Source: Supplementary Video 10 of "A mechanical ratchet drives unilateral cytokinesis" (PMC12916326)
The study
The authors ask how the large cells of early zebrafish embryos divide with a contractile actin band that has loose ends and never closes into a ring. They cut the band with a laser, perturb microtubules and measure the mechanical properties of the cytoplasm during the first cell cycles.

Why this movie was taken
It belongs to the magnetic tweezers experiments. Fluorescent magnetic beads (2.8 µm) were injected into the cytoplasm at the one-cell stage and pulled repeatedly by a magnet; in these experiments pulses generally lasted 5 s with 15 s pauses. Beads are orange, microtubules grey (the exact microtubule marker is not stated for this movie). Single panel, epifluorescence, 20x objective. The drawn outline at left marks the magnet tip, the "magnet on" square is the key for pulses, and the small icon shows which part of the embryo is imaged. No drug treatment is mentioned. The printed clock runs from 00:00 to 27:00, apparently min:s. Scale bar 100 µm.

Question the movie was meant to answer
How do beads respond to the magnet, and does this depend on where they are and on the microtubules around them?

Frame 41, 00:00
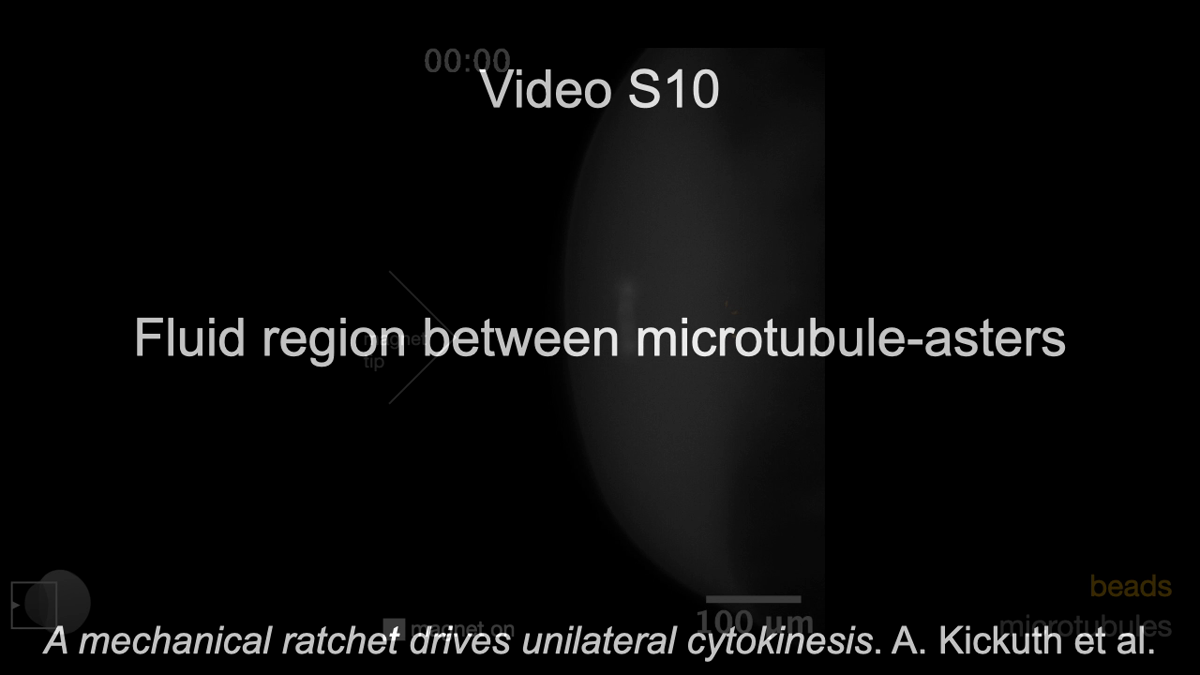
The system is an early zebrafish embryo, where large, yolk-rich cells divide quickly without a closed contractile ring. In each cycle a small spindle separates the chromosomes, then its poles grow huge microtubule asters that spread through the cytoplasm and meet near the future cleavage plane. From other work, asters can act as a scaffold that resists movement, while cytoplasm with few microtubules flows more easily. The injected 2.8 µm beads test this locally: under a similar magnetic pull, a bead in fluid cytoplasm should travel far and recoil little, whereas one held in a stiffer or more elastic network should move less or spring back. Pull also depends on distance from the tip, so position must be weighed too. The title card announces that this sequence concerns a fluid region between asters.

At the start, microtubules are concentrated in a narrow body roughly 80 µm long, lying inside the embryo's edge nearest the magnet, with its brightest spot at one end. It is probably a mitotic spindle, though a dim, out-of-focus view through the fading title leaves this open. No broad asters are resolved yet. A few beads sit about 100 µm deeper in the embryo, and a single frame cannot show their mobility.

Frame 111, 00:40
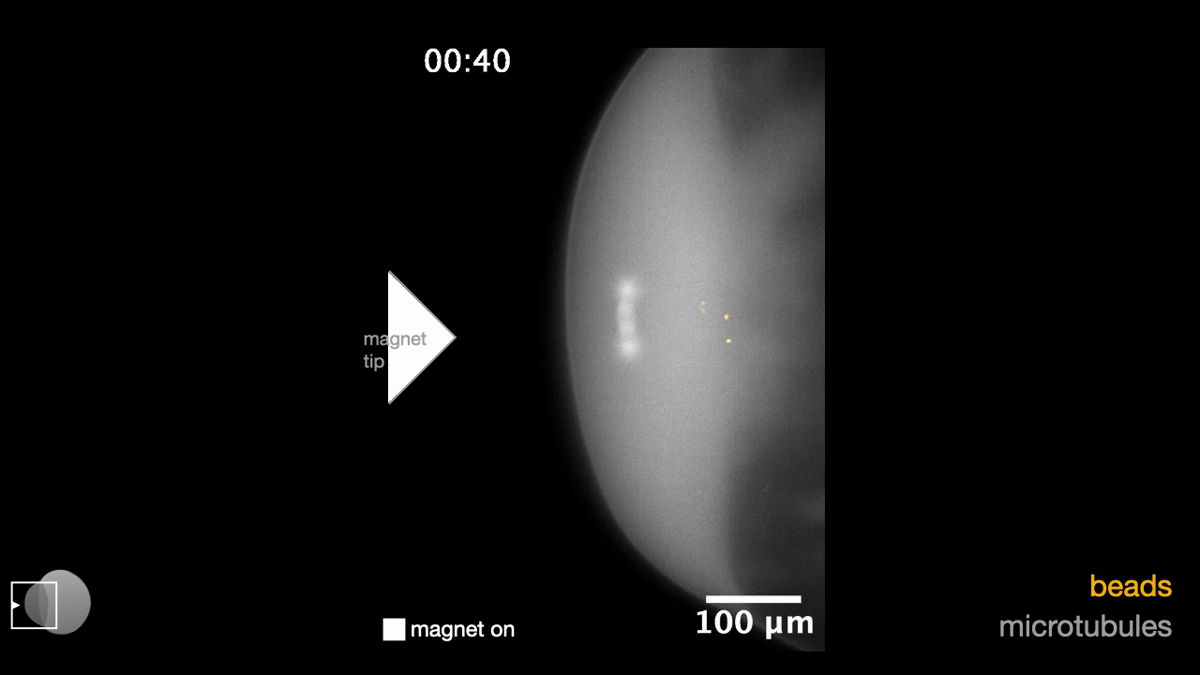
The embryo is in mitosis, and its cytoplasm yields to the magnetic pull. Microtubules are gathered into a bipolar spindle with two bright poles about 60 µm apart and dimmer material between them, confirming the earlier guess; both ends are bright, so the single bright end noted before came from the fading title. Neither the spacing of the poles nor their position changes, which suggests metaphase or just before anaphase elongation, and no large asters have formed.

Once the magnet is marked on, the beads creep toward it while the spindle and cell edge stay put, so the embryo itself is not drifting. Two beads move roughly 8 µm; the fainter pair above them appears to advance about 25 µm, though its dimness makes tracking less certain. Its members may form a small cluster that feels a larger force, or sit in less resistant cytoplasm. This fits a fluid, aster-poor cytoplasm, but the magnet is on at each sampled moment after switch-on, so recoil during pauses cannot yet be judged.

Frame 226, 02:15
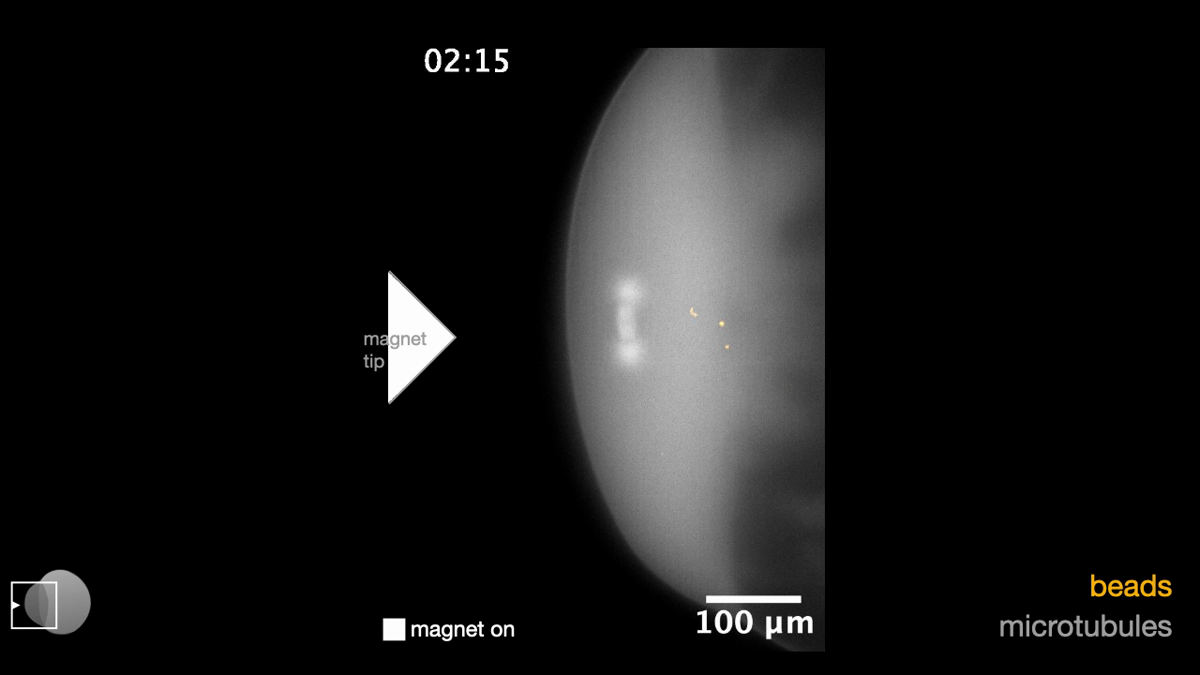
The spindle is probably starting to pass from metaphase into anaphase. Its poles are only slightly farther apart (about 62 to 66 µm), but each has broadened and now stands out from the middle. This would fit asters beginning to grow at the poles, although defocus could add to the width and no asters yet reach the beads.

The pull ends at about 00:45, and the cytoplasm keeps what the beads gained: none backs away by more than about 1 µm, so there is no large lasting recoil. Most of the movement in this interval comes afterwards, with the magnet off for about 90 s. The leading beads, now drawn into a tight clump, creep about 6 µm farther toward the cell edge, the middle bead about 5 µm and the farthest barely 1 µm. The magnet cannot drive this advance, so a slow cytoplasmic flow probably does, stronger nearer the spindle than near the yolk.

All the beads also shift about 7 µm sideways, the farthest moving off the tip's axis. The same flow probably carries them.

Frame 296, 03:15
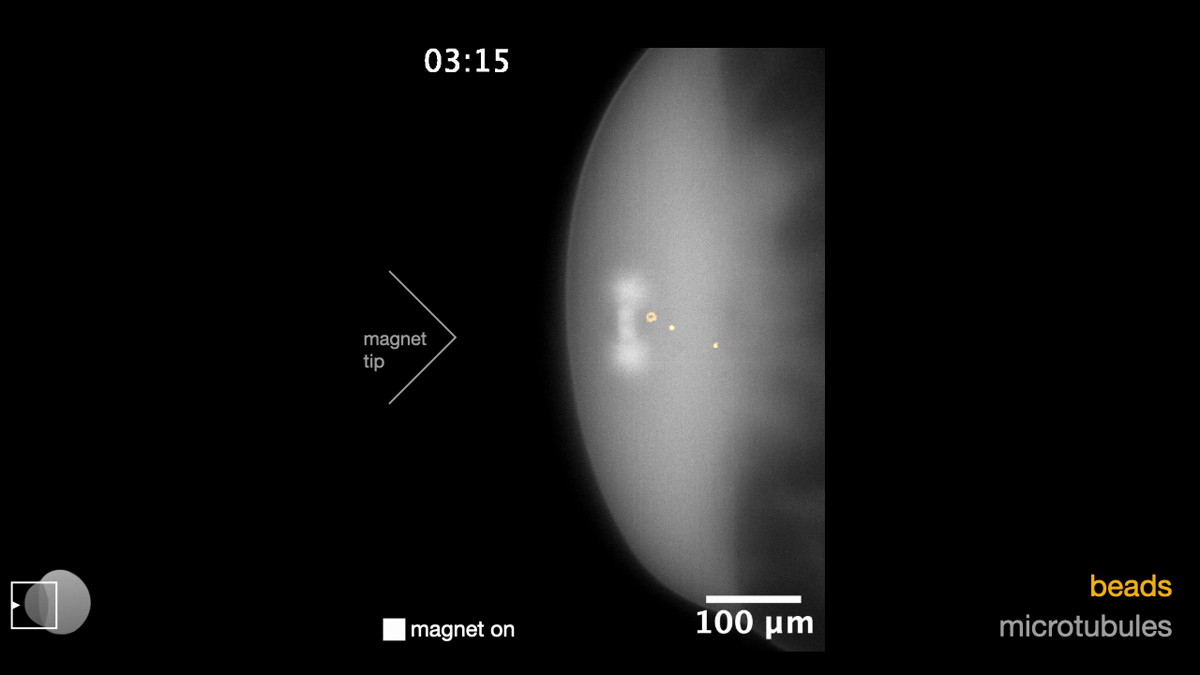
The cytoplasm beside the spindle yields like a viscous fluid under what is probably one sustained pull: the magnet is on at each sampled moment from 02:15 to 02:35 and off from 02:45. The leading bead signal advances about 45 µm and the middle bead about 55 µm, slowing and stopping once the pull ends. Over the next 30 s they drift back no more than 2 to 3 µm, so almost none of the displacement is stored elastically. The farthest bead gains only about 12 µm, perhaps because of weaker force or greater local resistance near the yolk. The paths bend toward the tip, as expected for magnetic pulling rather than a shared flow.

The leading signal becomes a ring, so the "clump" noted earlier may be out-of-focus bead light. It stops about 25 µm from the spindle, but switch-off explains this without a barrier.

The spindle stays in place as its poles broaden and separate by only a few micrometres, consistent with early anaphase and aster growth.

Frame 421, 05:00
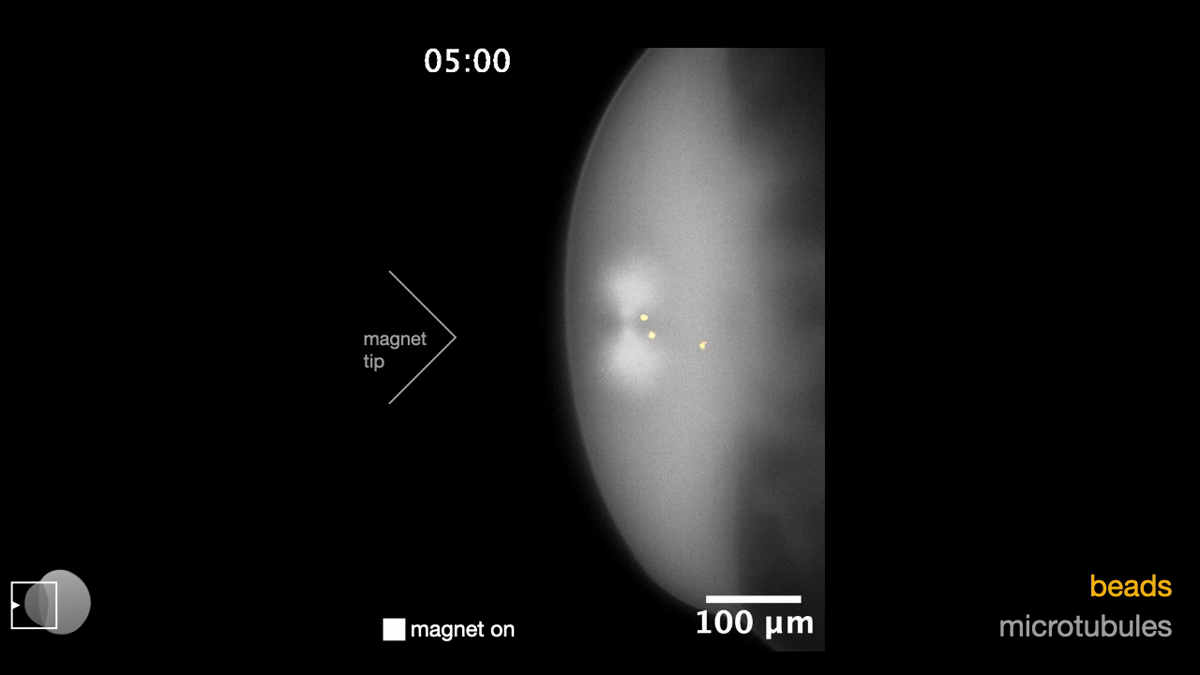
The spindle is giving way to two expanding asters, consistent with progression through late anaphase. Each pole's microtubule mass widens from about 35 to 60 µm while the middle thins and dims, yet pole spacing stays near 70 µm. Aster growth therefore outpaces separation; probably microtubules lengthen around the poles as spindle microtubules disassemble.

The cytoplasm remains mainly viscous, but bead responses now differ. During the magnet-on period sampled at 04:20 and 04:40, the middle bead advances about 20 µm to the edge of one aster and the farthest about 12 µm. The leading bead, nearest the magnet and facing the gap between asters, gains only about 5 µm. Distance from the tip alone cannot explain this order; microtubules or spindle material may resist it, although motion in depth is possible as its ring sharpens into a spot. With the magnet off at 05:00, all three essentially hold position, so no lasting recoil is evident.

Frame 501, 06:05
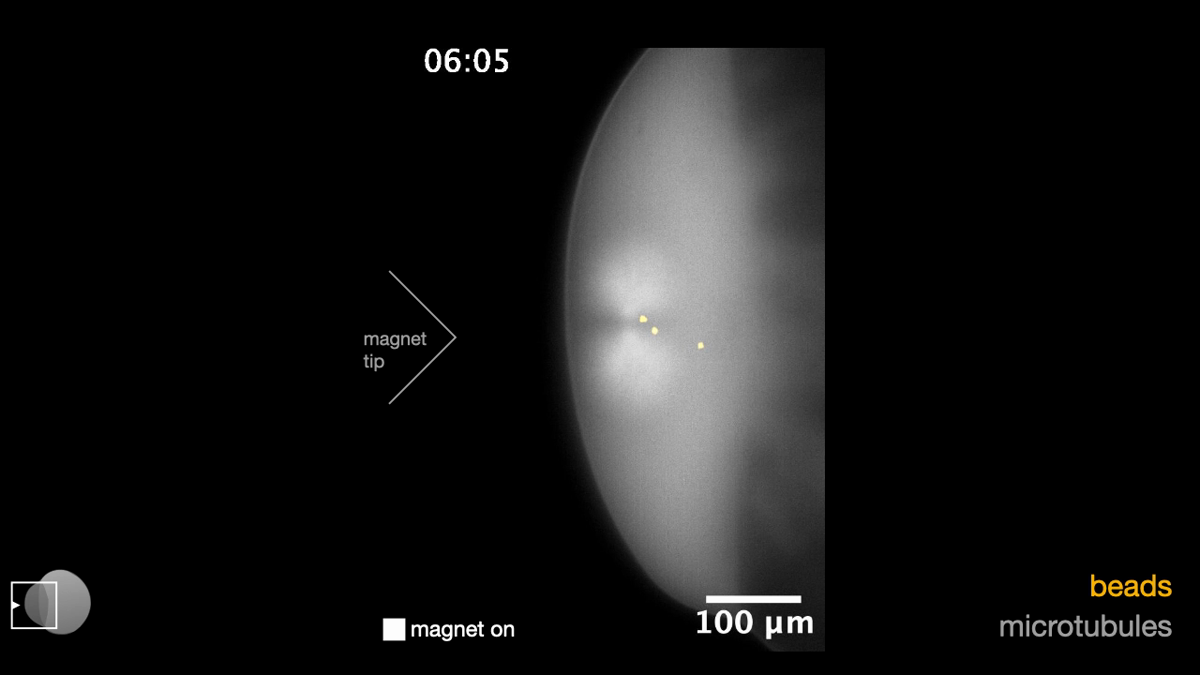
The two asters are growing outward, while a microtubule-poor zone persists between them and becomes better defined, consistent with late anaphase to telophase. Each aster widens from about 60 to 85-90 µm, and its brightest region shifts slightly away from its partner. The cell edge facing the magnet shows no indentation, so aster growth precedes any visible furrowing here.

With the magnet off at every sampled moment, the beads reveal slower forces in the cytoplasm. The middle bead, at the border of one aster, creeps steadily about 5 µm toward the midplane and 3 µm away from the magnet. The leading bead barely moves, so the two now sit closer together in the gap. The expanding aster is probably pushing the middle bead aside, or carrying it in a local flow; slow elastic recoil could explain the small retreat but not the larger sideways motion. The farthest bead drifts only about 2 µm toward the asters, so there is no general recoil. Resistance within the gap remains untested without a pull.

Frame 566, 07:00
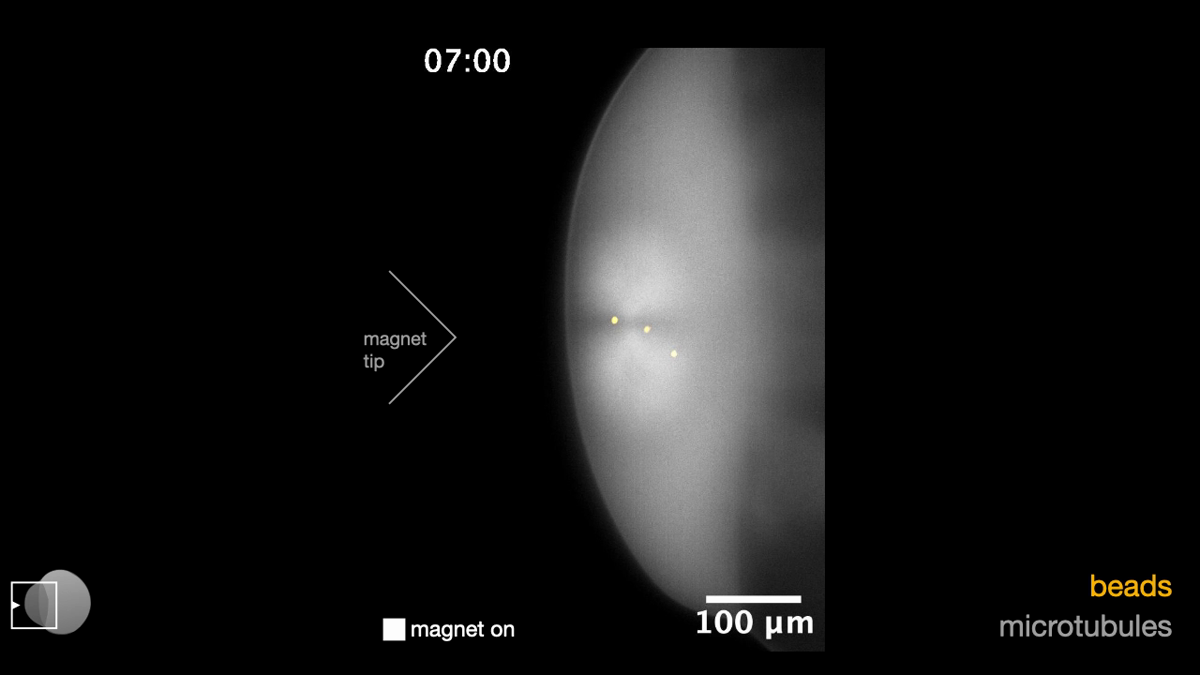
The cytoplasm between the asters now yields readily, while an aster seems to resist. During the pull, with the magnet on at every sampled moment from 06:15 to 06:40, the leading bead speeds up as it moves through the microtubule-poor gap and gains about 30 µm. The farthest bead does the opposite: it gains nearly 30 µm in the first 20 s, then almost stops at one aster's border while the magnet is still on, despite being closer to the tip. It also slips about 8 µm off the tip's axis, so aster structure or local flow probably deflects it. The middle bead, behind the leader, gains only about 10 µm, so resistance within the gap may be uneven or its pull weaker.

After switch-off, none recoils by more than about 2 µm. The leading bead gained only about 5 µm in the 04:20–04:40 pull, so spindle remnants there have probably cleared, although a stronger force nearer the tip contributes.

The asters keep expanding, their combined span growing from about 160 to 200 µm, with no furrow visible.

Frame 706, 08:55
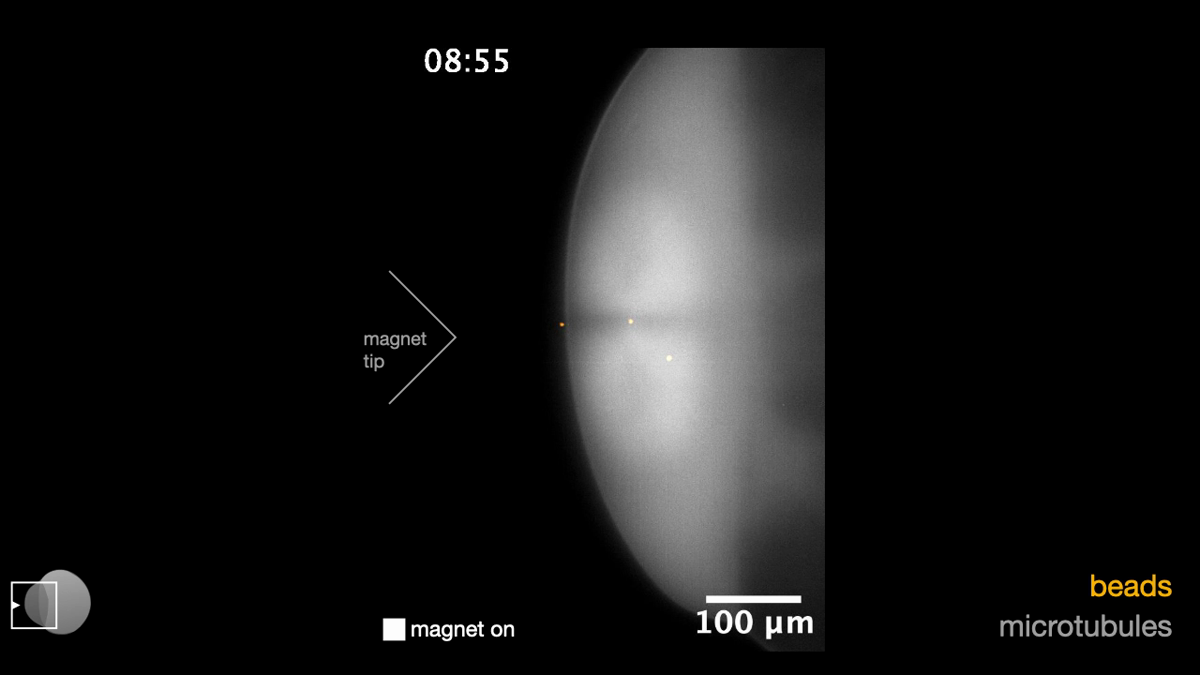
The gap between the asters now acts as a fluid channel to the cell edge, while the neighbouring aster holds its bead. With the magnet off until about 08:00, the leading bead keeps its position and the middle bead drifts about 7 µm sideways to the midplane, probably carried or pushed by the growing aster. In the next pull (on at 08:15 and 08:35), the leading bead travels about 55 µm to the cell edge. It is still there at 08:55 with the magnet off, so no recoil is evident, though contact with the cortex may hold it.

The middle bead gains only about 15 µm at the narrowest part of the gap, where residual midzone microtubules could resist, though its pull is also weaker. The farthest bead, now within an aster, gains about 5 µm, against about 30 µm in the previous pull, which suggests local stiffening.

The asters' combined span reaches roughly 270 µm, yet a thin microtubule-poor band persists between them. In other large embryos, such boundaries help specify cleavage, but no furrow indents the edge here.

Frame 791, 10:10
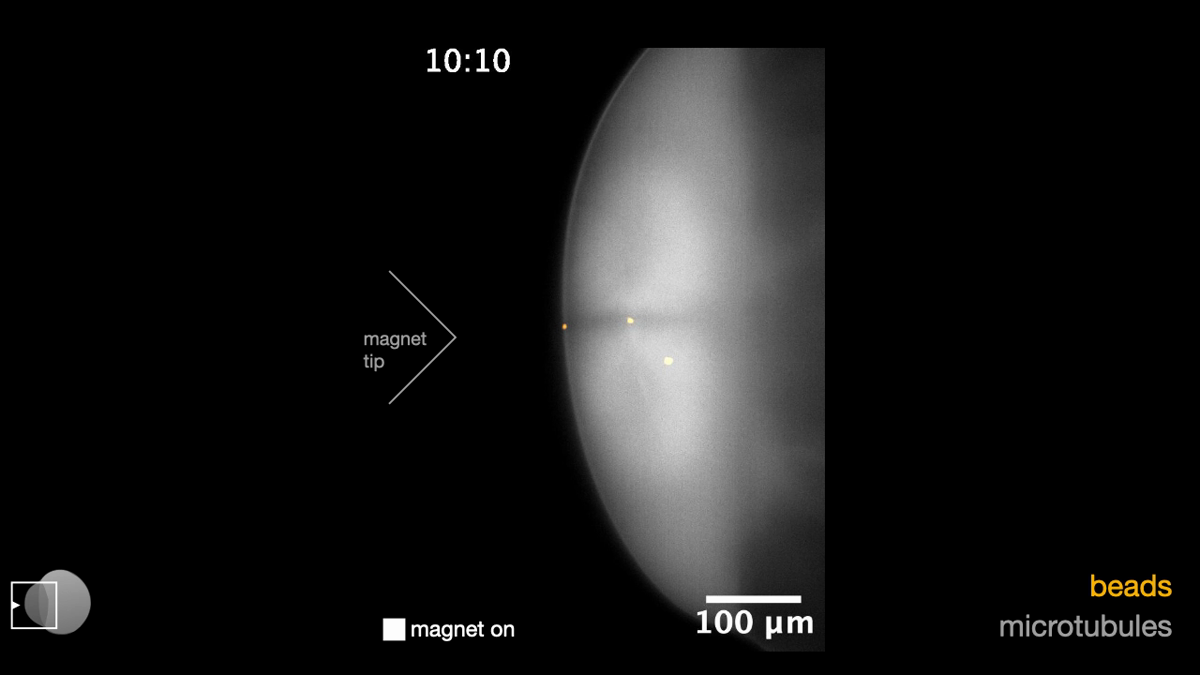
The cytoplasm stores almost none of the last pull. Over about 75 s with the magnet off at every sampled moment, all three beads stay within about 3 µm of where they were. The leading bead at the cell edge slips about 3 µm inward by 09:30, then stops, a small give against its roughly 55 µm journey. The cortex and membrane it was pressed against may be relaxing, but retention there cannot be read as fluidity of the gap. The middle bead stays in the microtubule-poor band. It fades at 09:10 and returns in place, so it or the focus probably shifts in depth.

The bead inside the aster moves about 3 µm away from the midplane, probably carried with the aster, which fits a bead coupled to the microtubule network. The asters keep spreading outward at nearly their earlier pace, each front advancing almost 20 µm/min, so that together they span a little over 300 µm. The band between them persists, so something probably still keeps the opposing microtubules from mixing. No furrow indents the edge facing the magnet.

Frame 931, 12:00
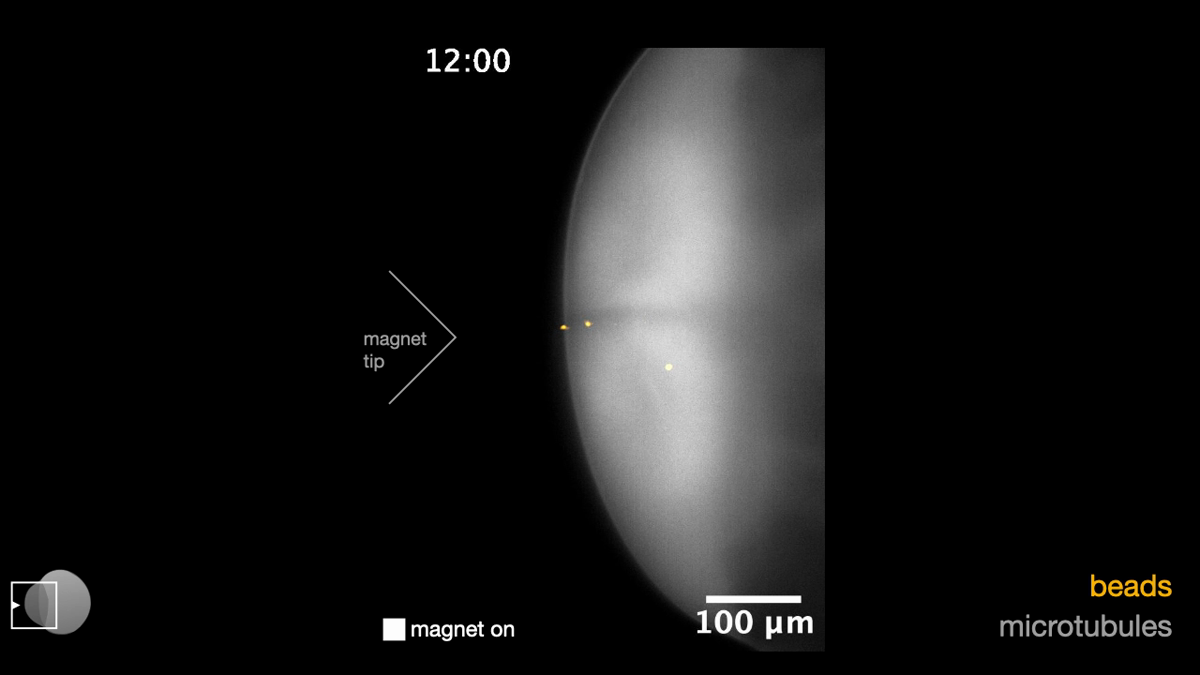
The microtubule-poor gap still flows, while the aster beside it lets its bead advance only a little. During the pull (magnet on at 10:25, off by 10:45), the middle bead travels about 40 µm along the gap and stops about 25 µm short of the cell edge. It keeps that gain for 75 s with the magnet off at every sampled moment. It gained only about 15 µm in the previous pull, so midzone remnants have probably cleared, although stronger force nearer the tip may add to this.

The bead inside the aster advances only about 5 µm, then loses nearly all of it by 12:00. Elastic recovery of the microtubule network could explain this. However, the retreat continues over the whole 75 s, and the microtubule pattern shifts a similar few micrometres away from the magnet in both asters, including the one that holds no bead. Transport with the aster or a cytoplasmic flow is therefore at least as likely, and the bead also drifts about 7 µm away from the midplane.

The asters extend farther outward as their interiors become less uniform and brighter microtubule rims flank the gap. Microtubules are probably being lost nearer the centres. The cell edge remains unindented, with the leading bead still against it.

